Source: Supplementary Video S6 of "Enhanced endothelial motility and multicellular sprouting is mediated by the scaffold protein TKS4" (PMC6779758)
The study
Tks4 is a scaffold protein known to organise the cytoskeleton of podosomes and lamellipodia. The authors remove it by siRNA in human endothelial cells, or use cells and tissue from Tks4-knockout ('nee') mice, and test cell movement on flat surfaces and inside gels, matrix digestion, sprouting and vessel development.

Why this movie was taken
It is a comparison with the endothelial cells, using another primary cell type. Fibroblasts prepared from tail tips of wild-type (left, 'WT') or Tks4-knockout (right, 'Tks4-KO') mice were seeded inside collagen I gel (1.7 mg/ml) and filmed in parallel. Phase contrast, 10x objective, no fluorescent marker; cells lie at different depths, so some are out of focus. The methods give one image every 10 min; the printed clock runs from 0 to 24 h. Scale bar 100 µm. Cells were tracked by hand to measure speed and displacement.

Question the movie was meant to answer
How do fibroblasts move within a 3D collagen gel, and does this differ between cells with and without Tks4?

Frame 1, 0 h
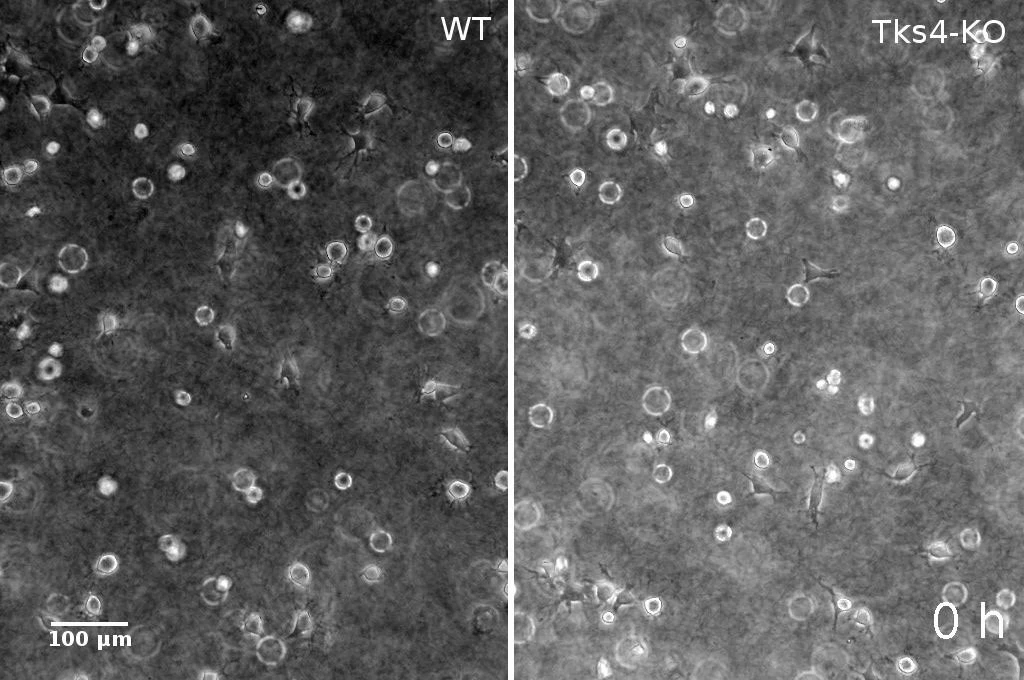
Tail-tip fibroblasts from wild-type and Tks4-knockout mice are suspended singly in a collagen I gel and have only begun to engage it. Fibroblasts in such gels typically grip fibrils through integrins, extend actin- and microtubule-supported processes along them, and pull with actomyosin. To advance, the cell body and its stiff nucleus must squeeze through pores, or the cell must widen them by pulling fibrils aside or digesting them with membrane-bound proteases such as MT1-MMP. Tks4 is a Src substrate that helps assemble podosomes, where such proteases are concentrated, and lamellipodia. Its loss could therefore slow invasion, or matter little if the cells mainly push and pull through a permissive gel.

At 0 h most cells of both genotypes are still round and refractile, the shape left by detachment and embedding, with no long axis to suggest a direction of travel. A minority have started to spread: several wild-type cells carry short, spiky processes around the body, and some knockout cells are already angular or branched. Tks4 is thus not strictly required for first protrusions. Some round cells may be dead or slow to attach; one frame cannot tell, nor can it reveal speed. The broad, faint rings are cells at other depths, not larger cells.

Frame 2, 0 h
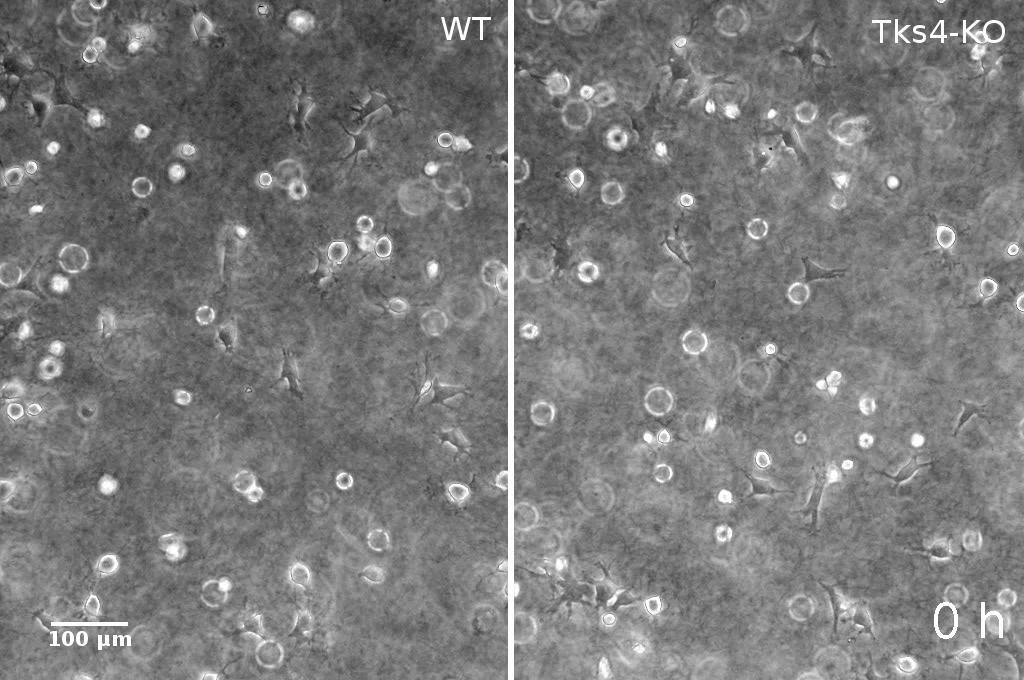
Fibroblasts of both genotypes are turning their first grips on collagen into real spreading, and within a single ten-minute step. Cells that had short processes around a refractile body now lengthen and branch: in the wild-type gel, one member of a round cluster has lost its bright halo and become irregular, and another cell shows a long, thin process along one axis. Knockout cells do the same; an oval one has become a narrow, pointed cell, and some rounded bodies have flattened into dark, branched shapes. The halo fades because a spreading cell becomes thinner.

Probably actin polymerisation drives the processes out, and integrin anchorage lets actomyosin pull the body into line with them. Cell bodies have hardly left their places, so this is mostly shape change, not yet migration. Many round cells remain unchanged in both gels, so engagement is staggered, or some are not viable. No clear effect of Tks4 loss on early spreading is visible.

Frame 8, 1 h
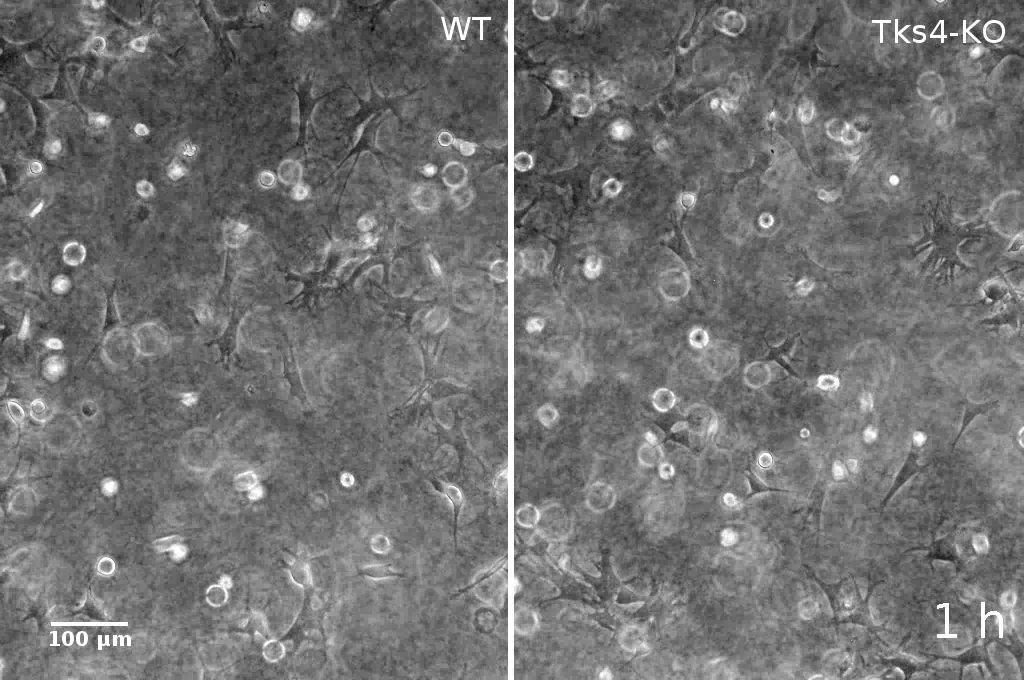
Spreading speeds up in fibroblasts of both genotypes, and the knockout cells show its sequence best. One large round knockout cell bristles with short processes, loses its halo and becomes a many-armed star within roughly half an hour; its neighbour follows slightly later. Arms reaching out on all sides suggest that actin-driven protrusions are testing fibrils all around before any one front dominates. Other knockout cells are already further on: one short, branched cell has drawn out into a spindle, probably as actomyosin tension favours its best-anchored ends.

Wild-type cells take similar forms: a round member of the cluster has opened into a branched cell, and another has sent out one long tail-like process. Tks4 is therefore not strictly needed for either radial or elongated spreading here, although HeLa cells depleted of it spread about 25% less on fibronectin (PMC3160312), a deficit that one field could hide.

Bodies still travel little. Even round knockout cells without visible processes shift by a few micrometres together, so the gel itself is probably settling or being pulled, and small displacements are not proof of migration.

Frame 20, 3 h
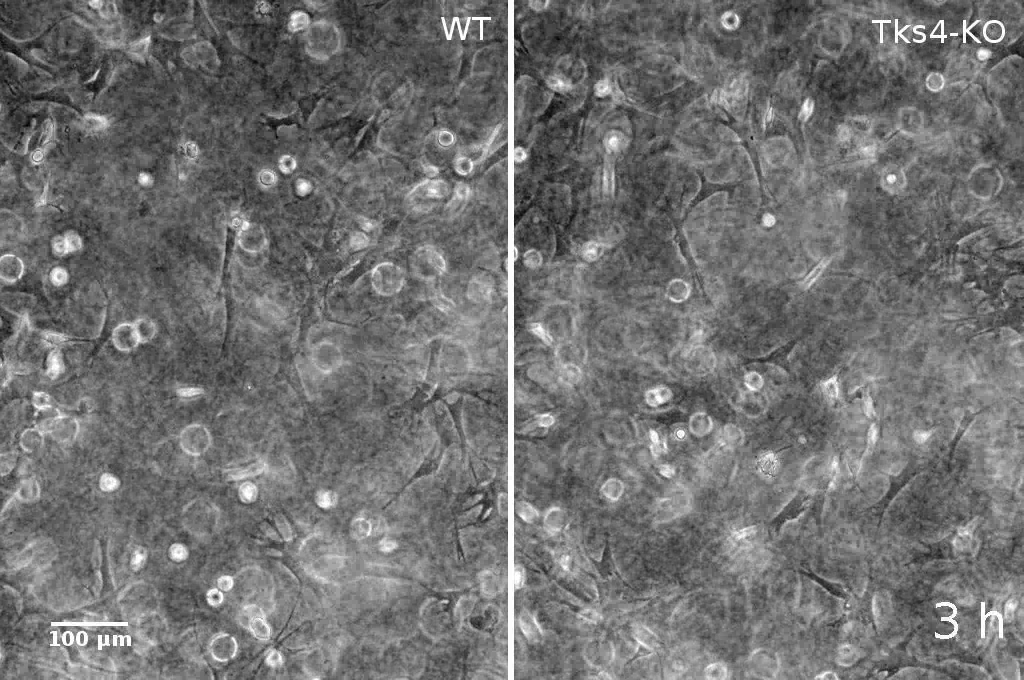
Fibroblasts of both genotypes are moving from many-armed exploration to one long axis, the polarised state that usually precedes directed crawling in collagen. The area covered by thin, spread cells climbs most steeply in the first hour of this interval and then begins to level off, much alike in both gels. The wild-type cell with a branched, clawed end draws in its side arms and becomes a single thin spindle, while the wild-type star in the cluster narrows along a diagonal. In the knockout gel a short cell stretches out while a rounded one at its upper end spreads side arms, so the pair looks like one spindle with a forked end. Presumably actomyosin tension strengthens the best-anchored ends while weaker arms retract, with microtubules supporting the shafts.

One round wild-type cell becomes pointed, then a spindle within about an hour, apparently skipping a broad star stage. A round knockout cell instead loses its smooth outline within about ten minutes and swells into a granular, blebbed ball, which suggests dying rather than spreading. A star-shaped neighbour leans against it, narrows to a stalk and is lost from view.

Many other cells stay round, and these spindles have lengthened more than they have travelled. Tks4 is evidently dispensable for elongation here; its effect on speed remains open.

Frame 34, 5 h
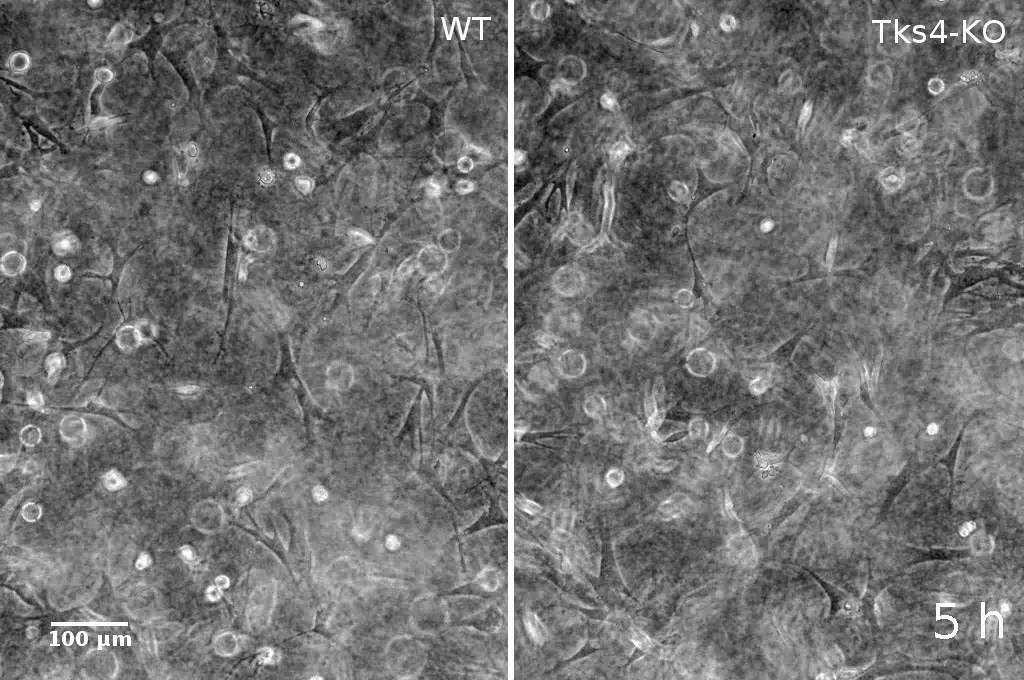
Some fibroblasts of both genotypes are now passing from elongation to translocation, with the cell body following its own process through the gel. In the knockout gel, the lower cell of the end-to-end pair slides its thick part roughly 45 µm away from its partner, leaving a thin strand between them. A round neighbour barely shifts, so gel settling cannot explain it. A wild-type spindle in mid-gel likewise advances, while the long, straight one beside it stays almost in place: being polarised does not guarantee travel.

Probably adhesions at the front hold while actomyosin draws the nucleus forward and the rear lets go late; protease use cannot be seen. Another knockout cell, out of focus, lengthens and ends in a splayed foot. The granular knockout ball keeps its place and its bubbly texture without spreading, as remains or a dying cell would. Tks4 is evidently not required for body movement, but speeds remain uncompared.

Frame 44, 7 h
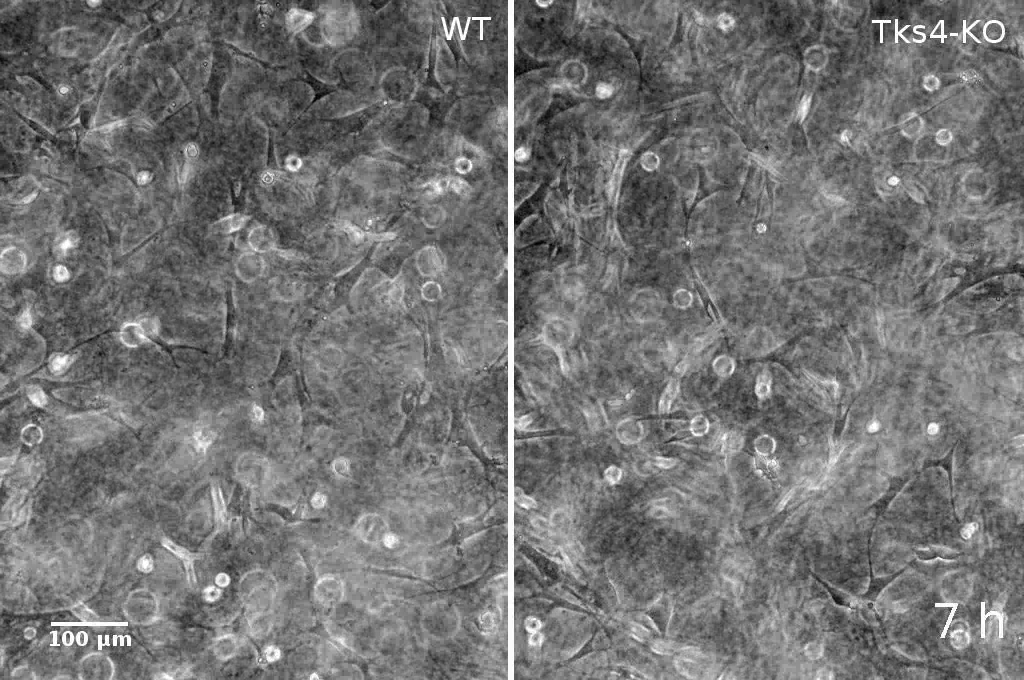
Fibroblasts of both genotypes now migrate unevenly, with some bodies advancing while neighbours keep reshaping in place. In the knockout end-to-end pair, the upper branched body stays put while the lower one, now narrow, moves some 30-40 µm farther away, drawing out the thin strand between them. A deeper knockout cell roughly doubles its length, mostly within an hour, and reaches toward that moving tip. Lower in the same gel, another sends out a long process that reaches a star-shaped neighbour; true contact is uncertain in this depth of gel.

Wild-type cells are still being recruited: a round one opens into a Y shape within about an hour. The long, straight spindle loses its upper half from view, through retraction or a tilt out of focus.

Presumably adhesion and contraction set these pauses and advances. Tks4 loss prevents neither extension nor travel; average speeds need tracking.

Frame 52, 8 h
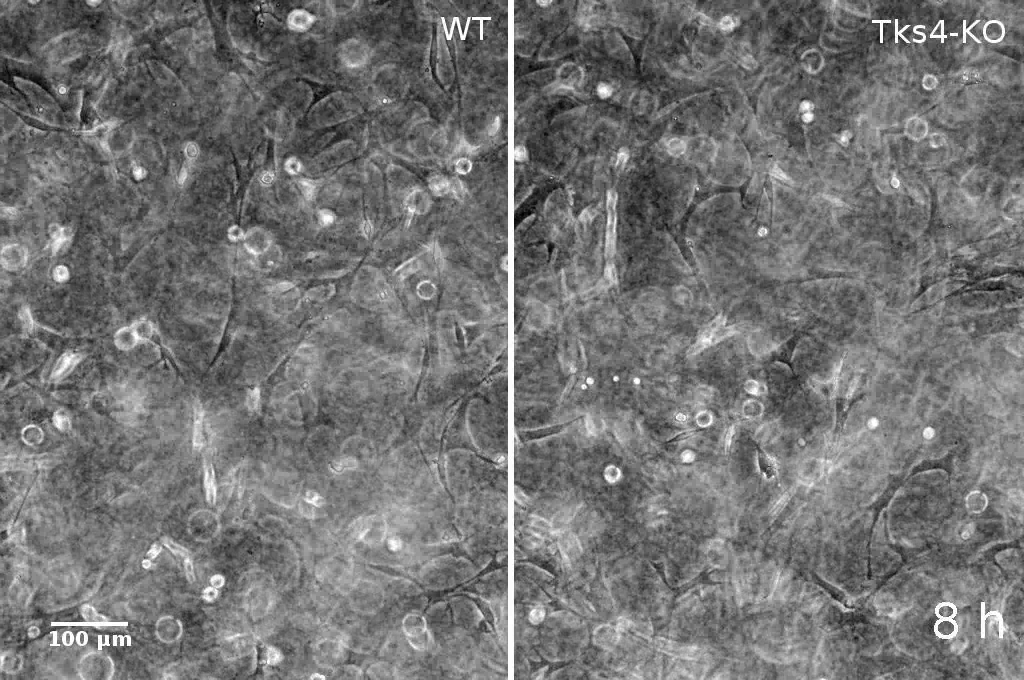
A knockout fibroblast almost certainly divides in this interval, so Tks4 loss does not prevent proliferation inside collagen. A bright spindle in the upper knockout gel withdraws its ends, becomes one compact refractile body within about half an hour, then abruptly appears as two small round bodies touching along the former spindle's axis. Fibroblasts typically round up in mitosis by loosening adhesions and stiffening their cortex, so not every round cell here is unspread or dying; in collagen, tumour cells also tend to split along their former long axis (PMC4872764).

Migration continues in cycles. A deeper, elongated knockout cell pulls in its lower end towards its upper one, probably by rear release and actomyosin contraction. A smooth, dark, pointed cell now stands against the granular ball, more likely a living neighbour lying on remains than the ball reviving. Four tiny bright particles appearing beside these cells may be fragments from a dying cell.

The wild-type straight spindle regains a long upper strand as its thick part shifts downward, which makes tilt or focus a likelier reason than retraction for its earlier loss. No genotype difference is evident.

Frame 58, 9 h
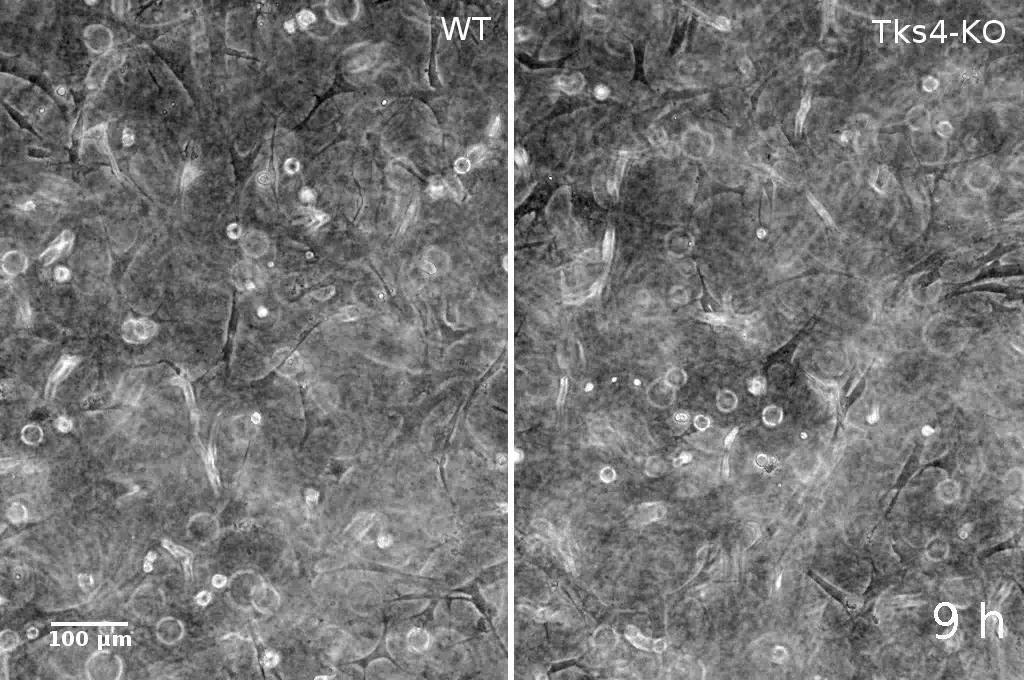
Knockout fibroblasts show opposite fates within one small region. A compact, triangular cell sends a process towards the upper right and becomes a long, tapered cell over the hour, probably by actin-driven extension as adhesions on collagen stabilise one front. Below it, the smooth cell lying against the granular remains thins to a stalk, loses it within about ten minutes and rounds into a small, clear-edged ball beside the clump. A living neighbour recoiling after its only grip failed is the likeliest reading, though a bleb from the dying cell cannot be excluded. A refractile oval profile nearby becomes round, possibly entering mitosis or shifting depth.

The two small bodies in the upper knockout gel stretch into a narrow, waisted spindle along the same axis. That fits daughters re-adhering end to end after division.

Wild-type cells also continue to remodel: a branched cell near the top stretches into a long spindle, and the straight spindle again loses its upper strand from view, so retraction and focus remain unresolved. Neither genotype evidently outpaces the other.

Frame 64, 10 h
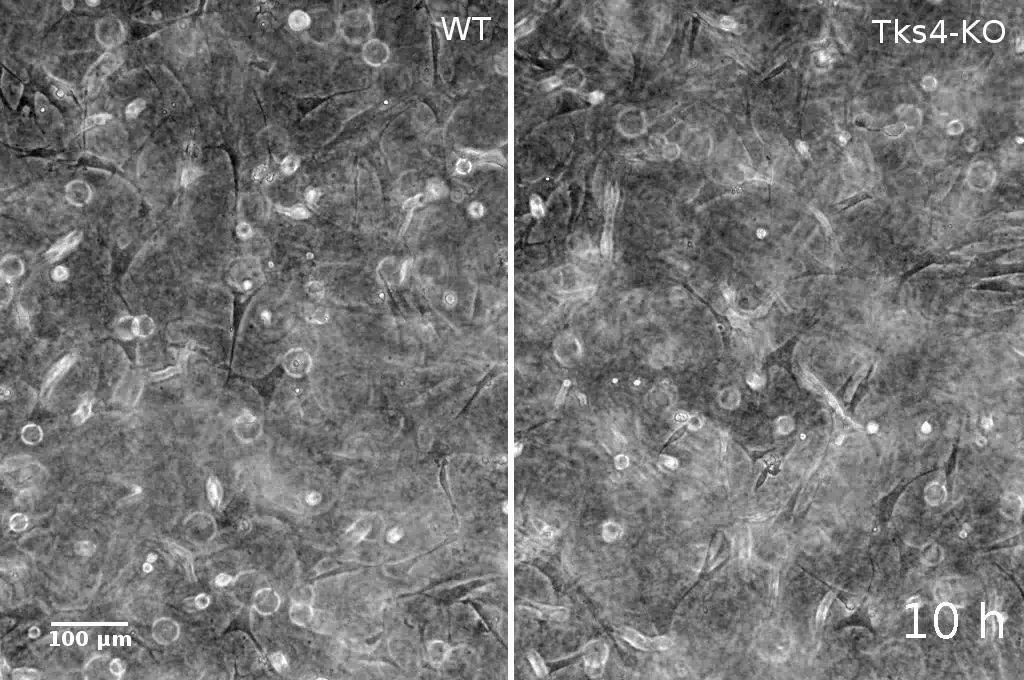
A knockout daughter pair and a knockout neighbour both regain their grip on the gel. The waisted spindle in the upper knockout gel resolves into two elongated cells lying end to end on the mother's axis, about an hour and a half after they split, and they then lose this alignment; that makes the division secure. Beside the granular remains, the cell that had rounded up spreads dark arms again over roughly half an hour and lengthens one process downward. Such quick recovery fits a living neighbour re-gripping collagen, not a dying cell.

Protrusions are also being abandoned. The triangular knockout cell has lost its upper-right process from view and is compact again, probably because those adhesions did not hold. A refractile cell beside it lengthens the opposite way to about 100 µm, and a short dark spindle emerges next to a round pair.

In the wild-type gel, what looked like one long refractile cell opens a gap and proves to be two that had met end to end; the lower becomes compact. The straight spindle's upper strand now has its own thick end, so it was probably a separate cell. A round wild-type cell turns into a granular cluster, probably dying. Both genotypes keep cycling between extension and retraction.

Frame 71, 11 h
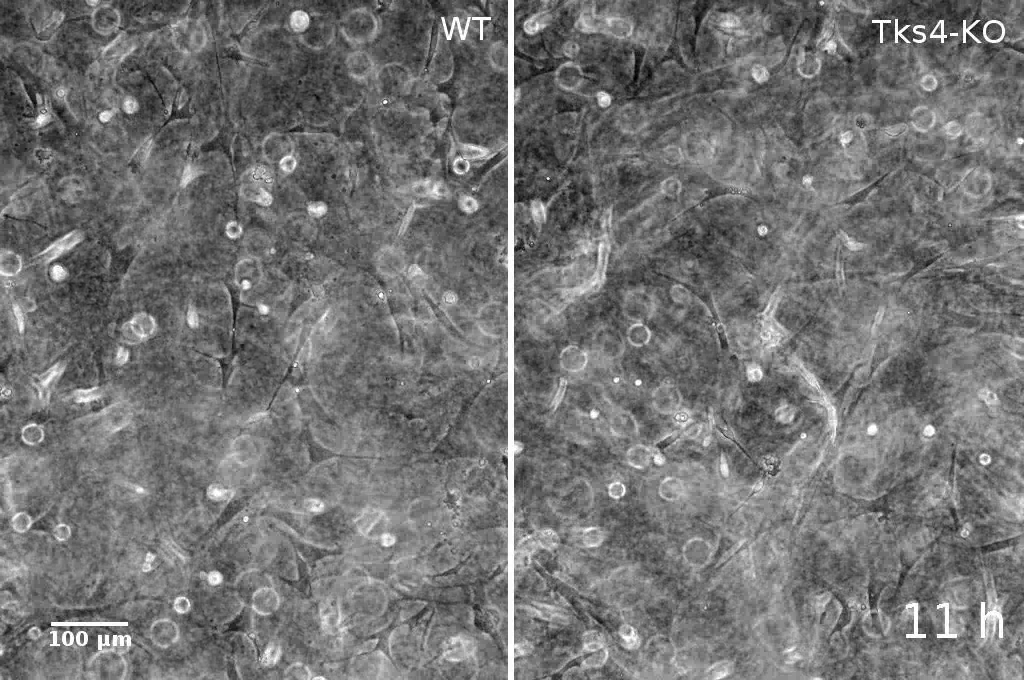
Fibroblasts of both genotypes are letting go of old contacts and advancing along new axes. In the knockout gel the granular clump stays where it was while its neighbour draws into a dark spindle up and to the left, its tip still touching the clump, and the downward arm disappears. The cell is moving its body off the remains before its last contact gives way.

Nearby, a slender knockout cell pushes its thick lower end roughly 20-25 µm past a small granule that hardly moves, so this is real advance and not gel drift. A two-armed refractile cell gathers into a ruffled body, then keeps one upward arm, probably through contraction after one side lost its grip. The long refractile cell quickly parts from a bright round body at its lower end and curves downward; the round body stays put.

In the wild-type gel, a refractile body leaves the partner it had been touching and moves steadily about 45 µm, while a round cell between their paths stays fixed, a clear translocation. A spindle over 100 µm long appears near a broad branched cell that fades, by reshaping or by entering focus. Both genotypes remain motile; speeds still need tracking.

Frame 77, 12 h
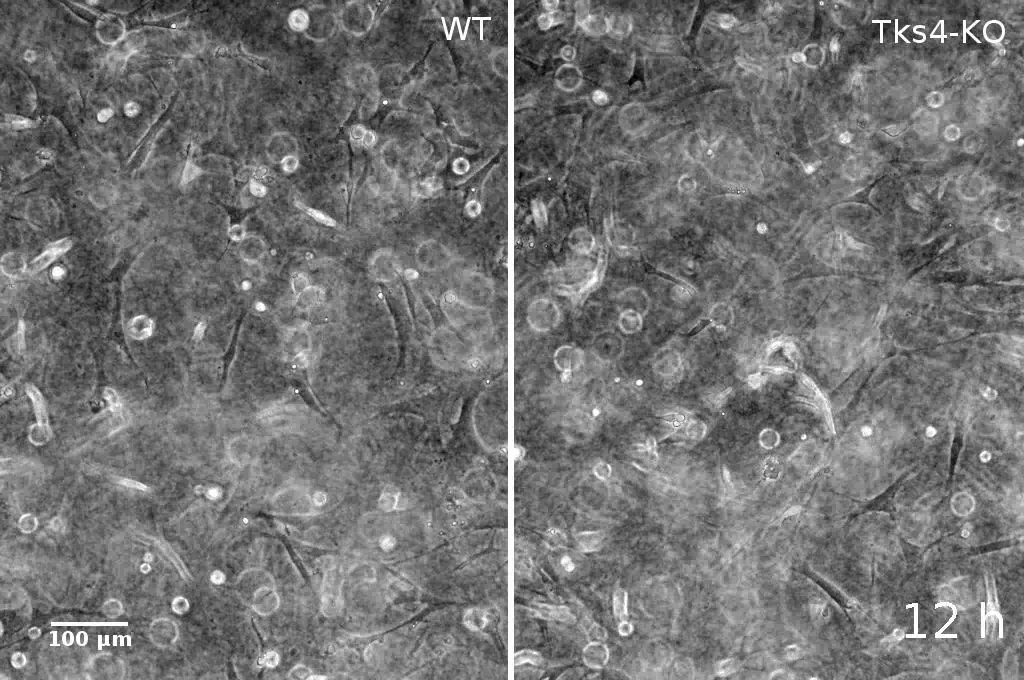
Fibroblasts of both genotypes keep abandoning weak contacts and consolidating one axis. Between 11 and 12 h the dark knockout spindle touching the granular clump draws its tip away, shortens and disappears within about half an hour, leaving the clump in place. A living neighbour has thus finished crossing the remains, although it may have left by changing depth.

The slender knockout cell that was advancing turns its lower end into a hooked process, then loses it. Its travel has stalled, probably because the new adhesions failed. The ruffled refractile cell withdraws its upward arm and gathers into an arch, presumably by actomyosin contraction, though a second cell may overlap it. The curved cell beside it keeps its lower tip free of the round body it left, while its upper end reaches towards the arch and a different round cell. It has therefore given up one contact and gained another at its opposite end.

Near the bottom of the knockout gel, a branched cell resolves into one diagonal spindle; an upper wild-type cell likewise exchanges branches for a long, narrow form. This shared remodelling shows no evident dependence on Tks4.

